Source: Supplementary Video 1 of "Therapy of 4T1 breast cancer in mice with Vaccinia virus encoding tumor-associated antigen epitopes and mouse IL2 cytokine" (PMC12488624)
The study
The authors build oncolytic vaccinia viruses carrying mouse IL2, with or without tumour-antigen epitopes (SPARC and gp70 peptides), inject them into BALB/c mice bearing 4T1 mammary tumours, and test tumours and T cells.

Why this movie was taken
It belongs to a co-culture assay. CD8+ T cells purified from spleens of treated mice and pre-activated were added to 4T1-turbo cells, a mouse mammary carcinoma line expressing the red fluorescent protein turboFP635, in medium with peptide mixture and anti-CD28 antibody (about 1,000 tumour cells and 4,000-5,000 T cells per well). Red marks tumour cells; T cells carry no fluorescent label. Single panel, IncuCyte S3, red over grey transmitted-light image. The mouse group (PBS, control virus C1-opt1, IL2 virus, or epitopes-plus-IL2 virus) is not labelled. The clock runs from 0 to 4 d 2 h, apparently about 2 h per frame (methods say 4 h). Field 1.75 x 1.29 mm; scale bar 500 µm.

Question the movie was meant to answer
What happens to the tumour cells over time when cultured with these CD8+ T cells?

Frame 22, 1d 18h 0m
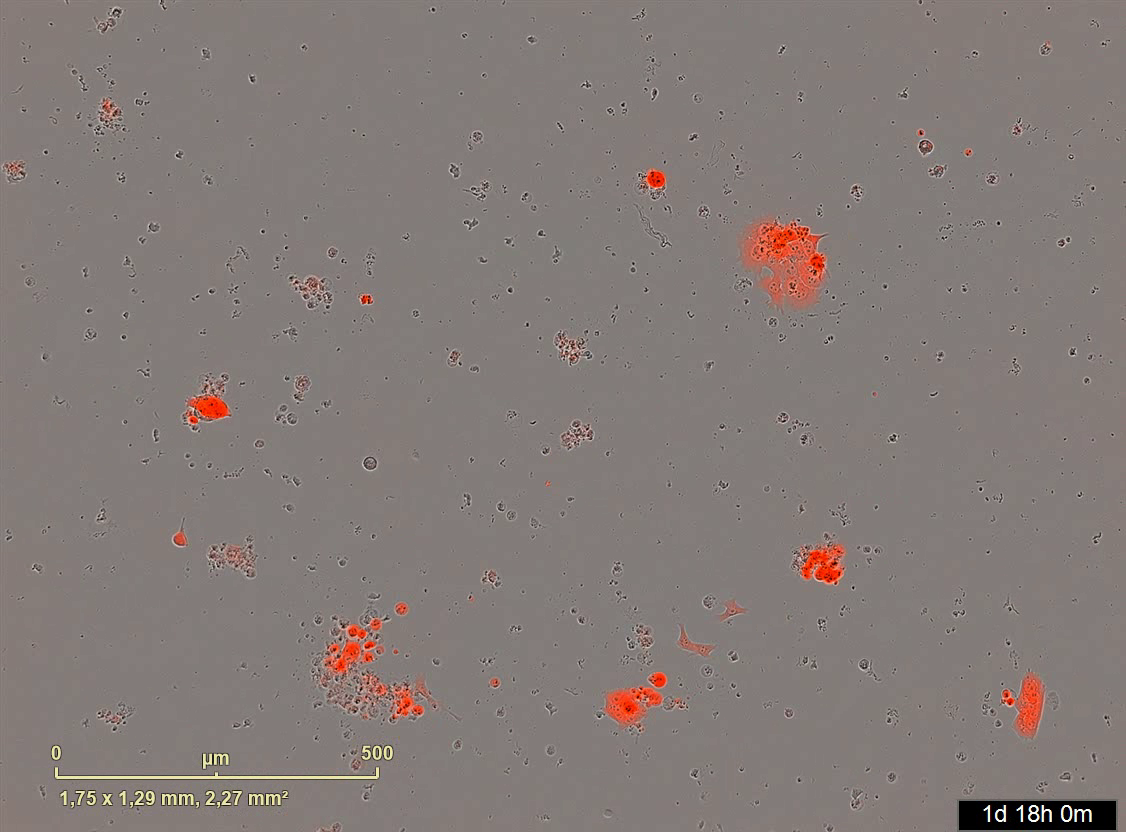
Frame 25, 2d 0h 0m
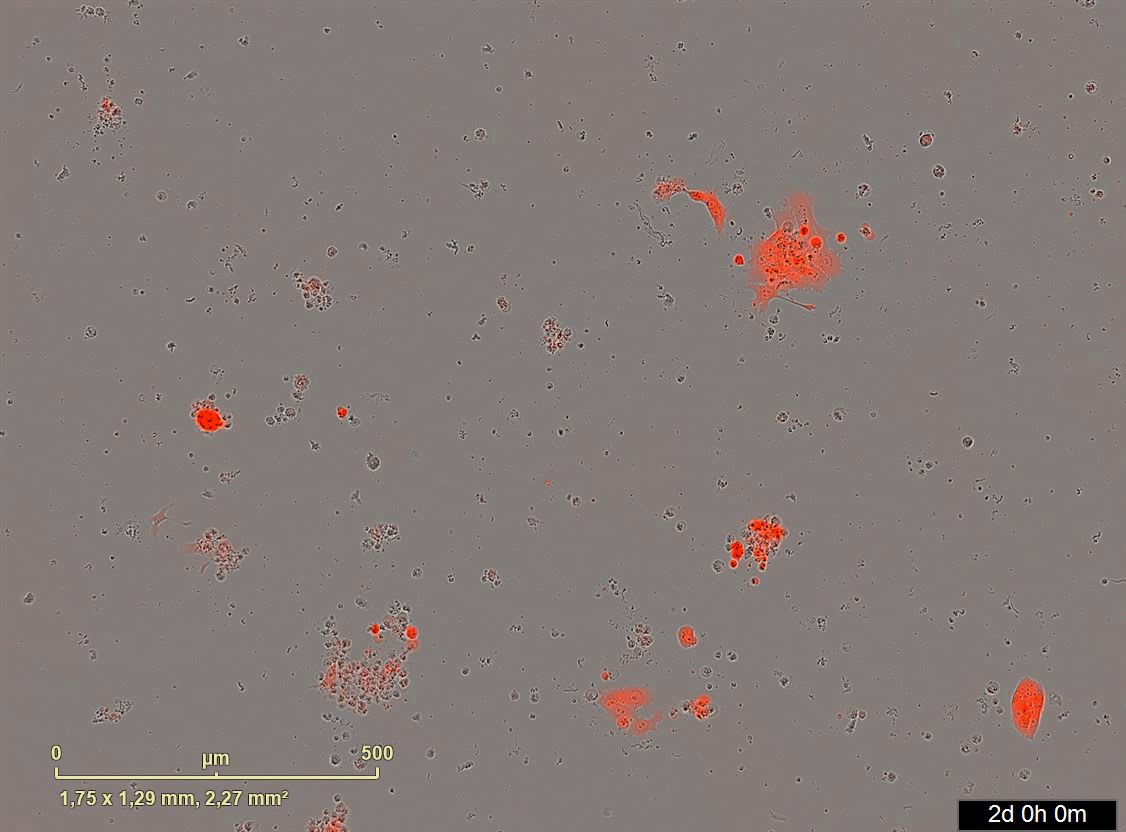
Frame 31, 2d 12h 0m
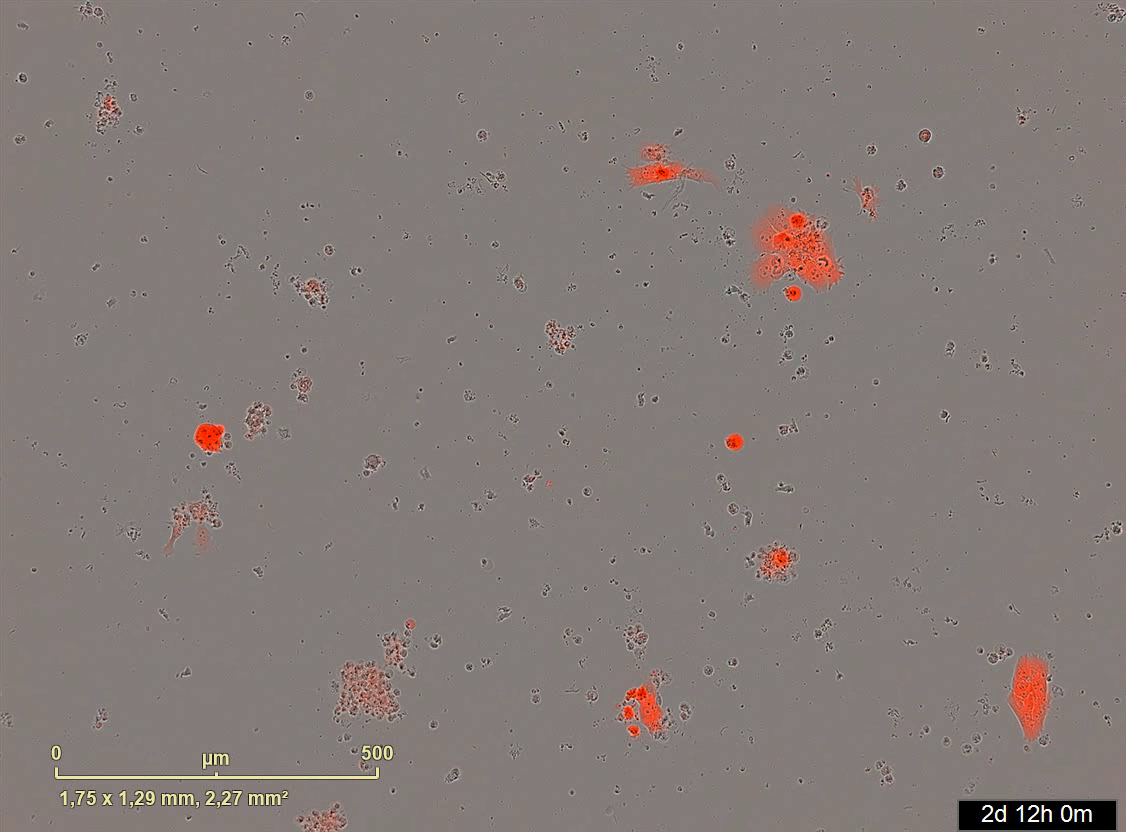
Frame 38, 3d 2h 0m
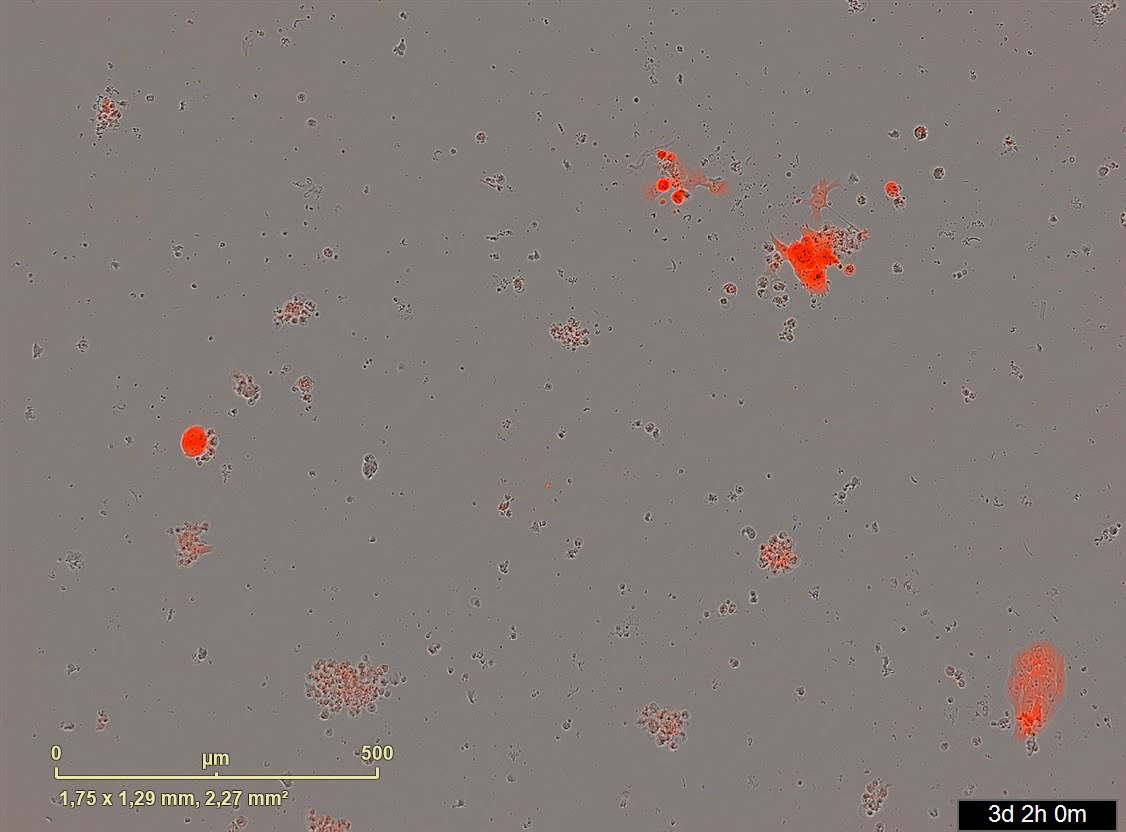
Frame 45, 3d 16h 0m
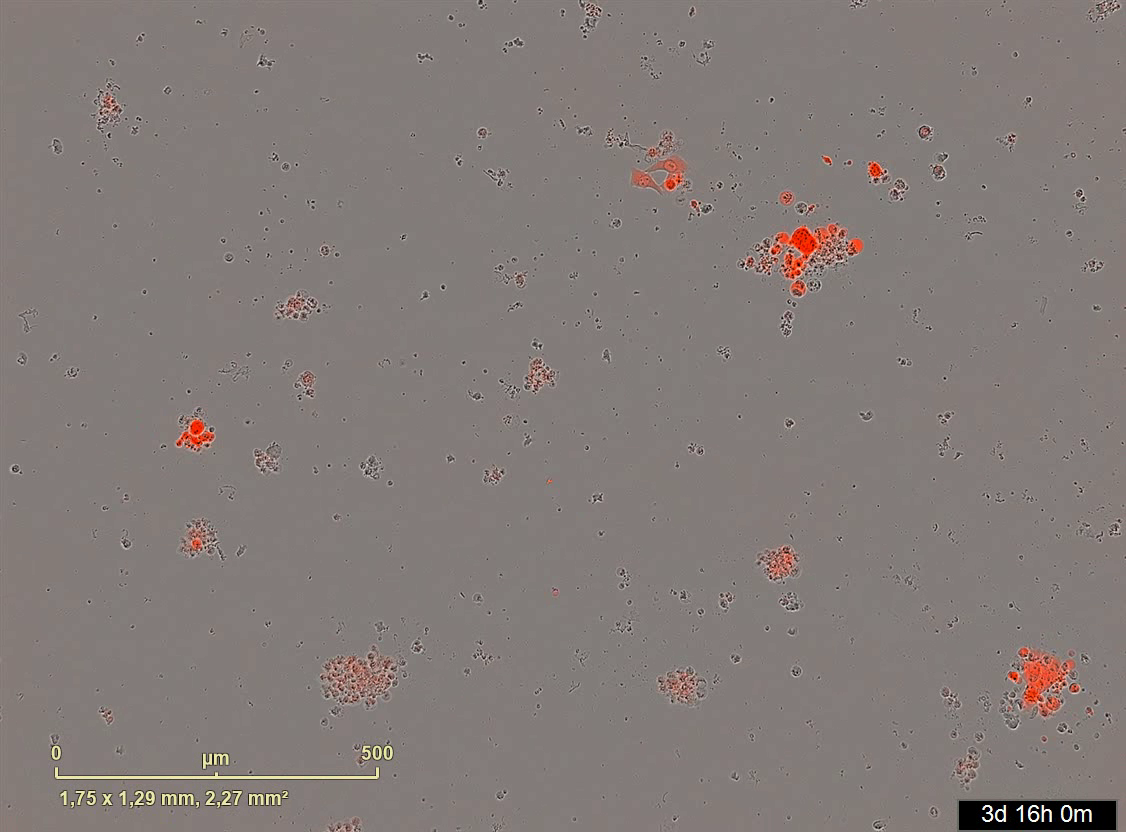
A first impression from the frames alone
Tumour groups compact into smooth, long-lived balls that outlast spread neighbours. Seen: the left-hand island sheds cells, sends out spindles, then packs into one smooth bright ball that holds its label for about 38 h while the nearby biggest island dies. Small dark spots pit the ball and unlabelled bodies sit on its edge. The lower-central group was also a tight ball, reopened into a nucleated sheet by 1 d 6-8 h, and survived past 2 d 12 h; the right-edge colony ends as a smooth remnant with several nuclei. Established: compaction lowers exposed surface, and tumour cells under T-cell attack have been reported to form transient cell-in-cell structures that resist killing. Inference: the ball may be a refuge, by compaction or cell-in-cell entry, rather than a step toward death. Simple loss of adhesion with strong cell-cell cohesion would look similar, and this ball finally fragmented without respreading.

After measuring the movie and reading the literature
Some attacked tumour islands become balls, then reopen
In one well of mouse breast-tumour cells with killer T cells, the remains of 4 of 9 tumour islands packed into smooth balls, and some balls reopened into spread cells, but packed islands did not clearly outlive spread ones.

The movie shows 4T1 tumour islands with CD8 T cells; its layout matches Fig 4E, the epitope-plus-IL2 group. The first reader proposed that packing into a ball may be a refuge.

What speaks against this comes first. No test of protection by T-cell removal, death dye or labelled T cells can be made from these files, and the other movie has no islands. The one possible comparison, packed against spread islands, gives no advantage to packing. Of four groups compact at the start, one was mostly destroyed in 4-6 h, two died during days 2-3, and one survived mainly as a growing sheet. That sheet about doubled in red signal while the left ball gained about 20%. Five of nine islands left no ball, including the biggest, the upper-right and the middle-right.

The balls themselves are real. Four of nine islands left a smooth multicell residue: left, lower-central, right-edge and middle-central. The left ball was about 50 um across and kept its label for about 46 h. Its area then rose by about half with a pale rim before it fell apart, so it may have been loosening when it was lost. With a tiny group near the top there are five balls. Three reopened into spread, nucleated cells: lower-central within 2-6 h, middle-central after about 6 h and the tiny top group. The last two are small enough for ordinary rounding to be possible. One stayed closed to the end, and one, the left, died.

The cause is untested. Packed groups do not need killing: they are common at 0 h in PBS and control-virus wells, which later spread. I tested plate handling, because the left island brightened in the frame of a 46 um field jump. Of four largely intact islands only the left one shrank there, so a shared contraction is not supported. The dark pits sit in the transmitted-light detail and cannot be named. T cells are unlabelled; the bodies at the ball's edge may be T cells or debris.

The nearest paper opened, PMC9489212, already reports reversible, packed, T-cell-induced survivors in 4T1, with membrane imaging. The source paper, in the text and figures opened, plots red intensity and lysed clusters only.

I conclude that the ball is most likely a reversible cohesive state of 4T1 islands adopted by some residues. It is not shown to protect them. This rests on one field, nine islands and no control movie, and does not extend beyond this well.

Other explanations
1. T-cell-induced cell-in-cell refuge (about 15%). For: reported for 4T1 with CD8 T cells, dynamic and reversible; 3 of 5 balls reopened. Against: compact groups exist at 0 h and in control wells; nesting not resolvable; no survival advantage; left ball died.
2. Contraction from plate handling (about 8% as main cause of the left ball). For: the left island brightened per area 1.41-fold at frame 20, when the field jumped 46 um, and Fig 4A shows a red step in all groups near 1.58 d. Against, tested in a check: no common contraction at frame 20; of the four islands still largely intact only the left one lost area (0.85), the others gave lower-central 1.23, right 0.98, upper-right 1.10; at frame 7 all four gained area.
3. Early death stage (about 7%). For: left ball ended in fragments. Against: 3 of 5 balls reopened and the left one held its label for 46 h.
4. Mitotic rounding: possible for the 23 um ball (frames 6-9) and the smallest top body; this would cut the reopening multicell balls to 1. Not for the left, lower-central or right-edge balls.
5. Chance differences in when T cells engaged (about 5% alone; compatible with the main reading). Unlabelled T cells make it untestable; ball and right sheet both began to fail near 3 d 12 h.

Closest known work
Nearest, opened: PMC9489212, transient cell-in-cell formation in tumour cells with T cells, including 4T1 with allogeneic CD8 T cells. Same: cell line, CD8 T cells, packed multinucleate survivors, reversible. Differs: they imaged membranes, nuclei and actin and measured resistance; here nesting is unseen and packed groups pre-exist. What is left as new: only a multi-day record in 4T1 in which 4 of 9 islands left a ball and 3 of 5 balls reopened without T-cell removal.
PMC5862898 (opened): 4T1 E-cadherin, clusters and tethers without T cells.
PMC9647090 (opened in part): round single tumour cells were more sensitive to T and NK killing than flat ones, against a rounding refuge.
PMC8410835 (abstract only): additive, reversible sublethal CTL damage.

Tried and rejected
Automatic count of compact objects mixes in single round cells and misses balls with debris attached; used only for areas. Fixed regions of a check were clipped by the field jump; replaced by shift-corrected regions in a check (middle-right is still unreliable there). Handling contraction tested in a check and not supported as a common response. Bleaching rejected (right sheet brightens in sum). Splicing: only frame 51 is a repeat. Superseded from the first draft: two reopening events became three after checks.

